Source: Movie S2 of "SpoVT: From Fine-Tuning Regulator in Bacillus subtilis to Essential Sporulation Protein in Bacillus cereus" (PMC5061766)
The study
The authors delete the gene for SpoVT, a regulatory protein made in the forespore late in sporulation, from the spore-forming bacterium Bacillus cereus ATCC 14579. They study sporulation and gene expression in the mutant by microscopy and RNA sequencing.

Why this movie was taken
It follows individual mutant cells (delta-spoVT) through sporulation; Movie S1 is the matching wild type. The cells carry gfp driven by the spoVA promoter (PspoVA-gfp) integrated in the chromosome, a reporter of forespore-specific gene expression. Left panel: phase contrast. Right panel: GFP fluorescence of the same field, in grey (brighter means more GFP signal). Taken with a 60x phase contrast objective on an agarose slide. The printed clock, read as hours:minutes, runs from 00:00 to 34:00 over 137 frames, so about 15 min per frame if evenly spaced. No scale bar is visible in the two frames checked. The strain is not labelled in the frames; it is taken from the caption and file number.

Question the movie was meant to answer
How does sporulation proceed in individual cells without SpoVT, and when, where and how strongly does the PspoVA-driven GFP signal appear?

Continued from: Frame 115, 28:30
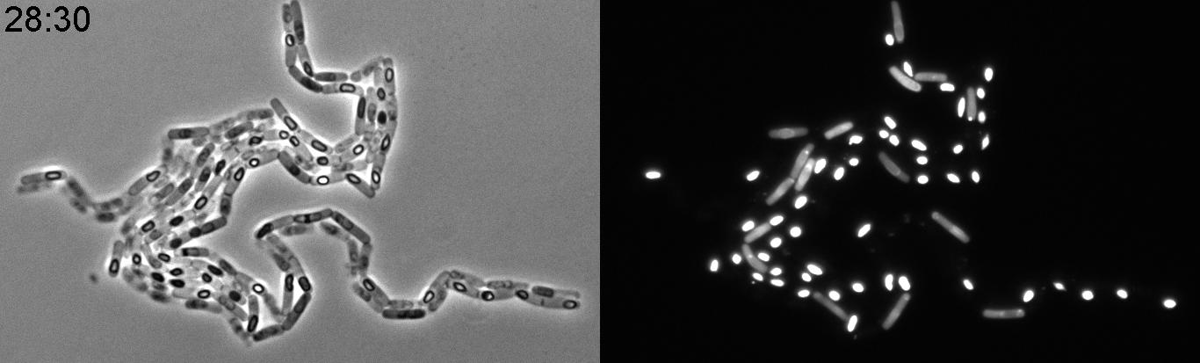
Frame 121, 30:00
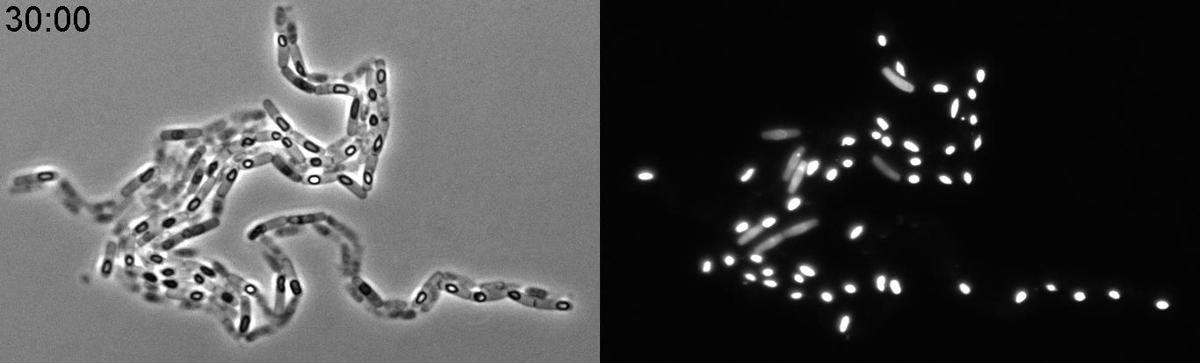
Clearance of failed cells continues to dominate: about ten GFP-filled rods go dark by 30:00, leaving roughly eight, two of them newly filled. Most empty within one 15-minute step, and losses come in clusters, with several at 28:45 and again at 29:30, including two rods along the lower pack. One rod at the pack's edge is only faintly lit at 28:45 and dark by 29:00, consistent with leakage over minutes. Emptied stretches of the long and left chains now look blurred and flattened in phase contrast, as expected for collapsing ghosts.

Forespore rupture has not ended, so surviving late is no guarantee of stability, which weakens my suggestion that the fragile ones were already gone. Two end-to-end cells in the central pack fail in turn, one by 29:30 and its neighbour by 30:00. They are probably siblings with similar age and defects, though chance is possible.

Most remaining forespores stay compact and GFP-bright, some with pale centres and others still phase-dark, so dehydration remains uneven.

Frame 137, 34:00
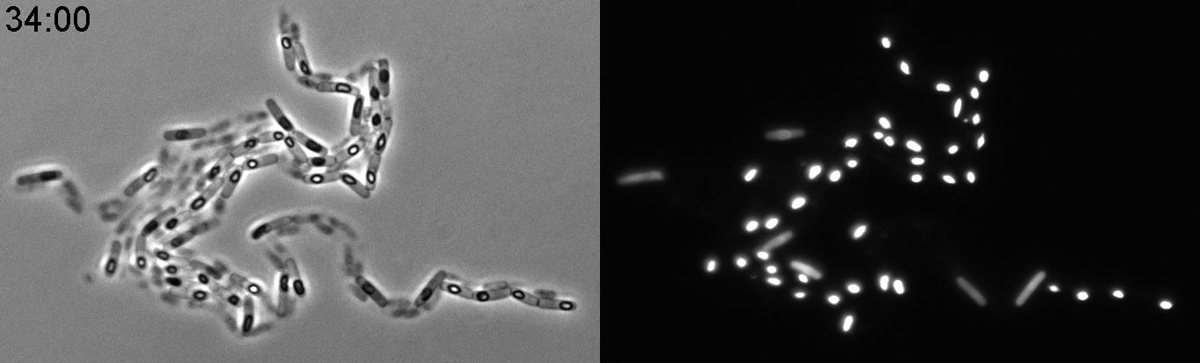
Both failures continue to the movie's end, now more slowly, while the surviving forespores mature only partly. Five forespores rupture by 34:00: two by 30:15, in the lower pack and long chain; one at the pack's lower left at 32:00, whose rod is only dimly filled and empty by 32:30; another in the long chain by 32:30; and the left chain's last compact one at 34:00. The last two lose their pale centres first, the long-chain forespore turning dark at 31:30, an hour before its GFP spills, and the left one at 33:45. A partly dehydrated core can therefore still fail, most likely by taking up water again before its envelope gives way. Several still-compact forespores, mainly in and near the upper chain, also turn from pale to dark, so more are probably on this path.

Apart from the brief one, about six filled rods go dark, leaving six. The upper chain's rod fades by 31:15 before vanishing, consistent with a leak. One of the central end-to-end pair empties by 33:15 while its partner stays lit, and the outlined rod at the pack's edge holds GFP throughout, so envelope survival remains individual.

Roughly 40 forespores stay compact and GFP-bright, and only about a third of them have a centre brighter than the background. In Movie S1 every wild-type forespore in view stays compact and refractile to the end. Without SpoVT, spoVA expression is thus strong and forespore-restricted, but late maturation is incomplete and unstable.

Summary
A starving *Bacillus cereus* rod divides into a mother cell and a forespore. In other work, sigma G in the forespore switches on spoVA, whose proteins import dipicolinic acid as the core dehydrates. Here a single spoVT mutant founder first grows into folded chains, with growth stopping at about 08:15 to 08:30. Forespore-restricted GFP starts in one forespore at about 09:15 and reaches about 75 by 11:15 and about 120 by 16:00. Dark forespores show in phase contrast from 12:00 to 12:30 and are plain by 13:30. Pale centres, probably marking the start of core dehydration, follow from about 15:30. From 18:00 some forespores lose the pale centre, turn dark and swell, and from 18:30 GFP spills abruptly into their mother cells. Affected cells number about seven by 19:15 and roughly forty by 24:00. Mother envelopes then fail too, first at 23:00 and mostly after 24:00, so filled rods go dark and leave blurred ghosts. By 34:00 roughly 40 of about 120 forespores remain compact and GFP-bright. Most still lack a refractile centre and many sit inside visible mother cells, so maturation looks incomplete and release is not evident.

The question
Without SpoVT, cells grow, form forespores and begin dehydration, but most forespores then rupture and survivors mature only partly. PspoVA-GFP is essentially silent at 00:00, appears from about 09:15 in forespores only, and is strong but uneven at 12:30, with brightness following start time. It brightens until most forespores look clipped, so peak level and any late decline cannot be judged. Whole-rod GFP, shown at 19:45 and 26:15, most likely reflects leakage from forespores and not mother-cell transcription, because ovals vanish abruptly as rods fill. The wild type in Movie S1 shows the same forespore-only GFP, starting later on its own clock (about 11:30), but its forespores gain bright centres typically two hours after GFP onset, and all of about 70 in view stay compact and refractile to 34:00. The failures therefore go with the deletion, within one colony per strain and without complementation. GFP clips in more mutant than wild-type forespores, but the two movies' display scaling is unknown, so strength cannot be compared.

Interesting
First, forespores lose refractility before they spill. Among failures that had gained a pale centre, about three quarters turned dark at least 15 minutes before GFP escaped, typically about an hour, with the GFP oval about a quarter larger. This resembles premature germination, in which spores turn phase-dark as the core rehydrates and swells; in *B. subtilis*, premature germination of spoVAA or spoVAB mutants is suppressed by deleting gerA [PMC11841064]. Weak cortex or a membrane defect remains possible. Terbium detection of dipicolinic acid, and deleting cortex-lytic enzymes or germinant receptors, would help separate these.

Second, early starters fail most: of the 39 forespores lit by 10:45, 34 were lost by 34:00, against 14 of the 42 lit from 11:45 on. Higher accumulated late-gene products, or less favourable conditions when they formed, might explain it; the association is clear, the cause speculative. Varying the timing of sporulation or the dose of germination genes would test it.

Third, mother-cell loss usually follows forespore rupture after minutes to hours, while many mothers with intact forespores persist to 34:00. Released forespore contents might promote lysis, or both compartments might be weak. The sequence is clear, causation speculative. A mother-cell fluorescent marker with propidium iodide, plus autolysin mutants, would test it.

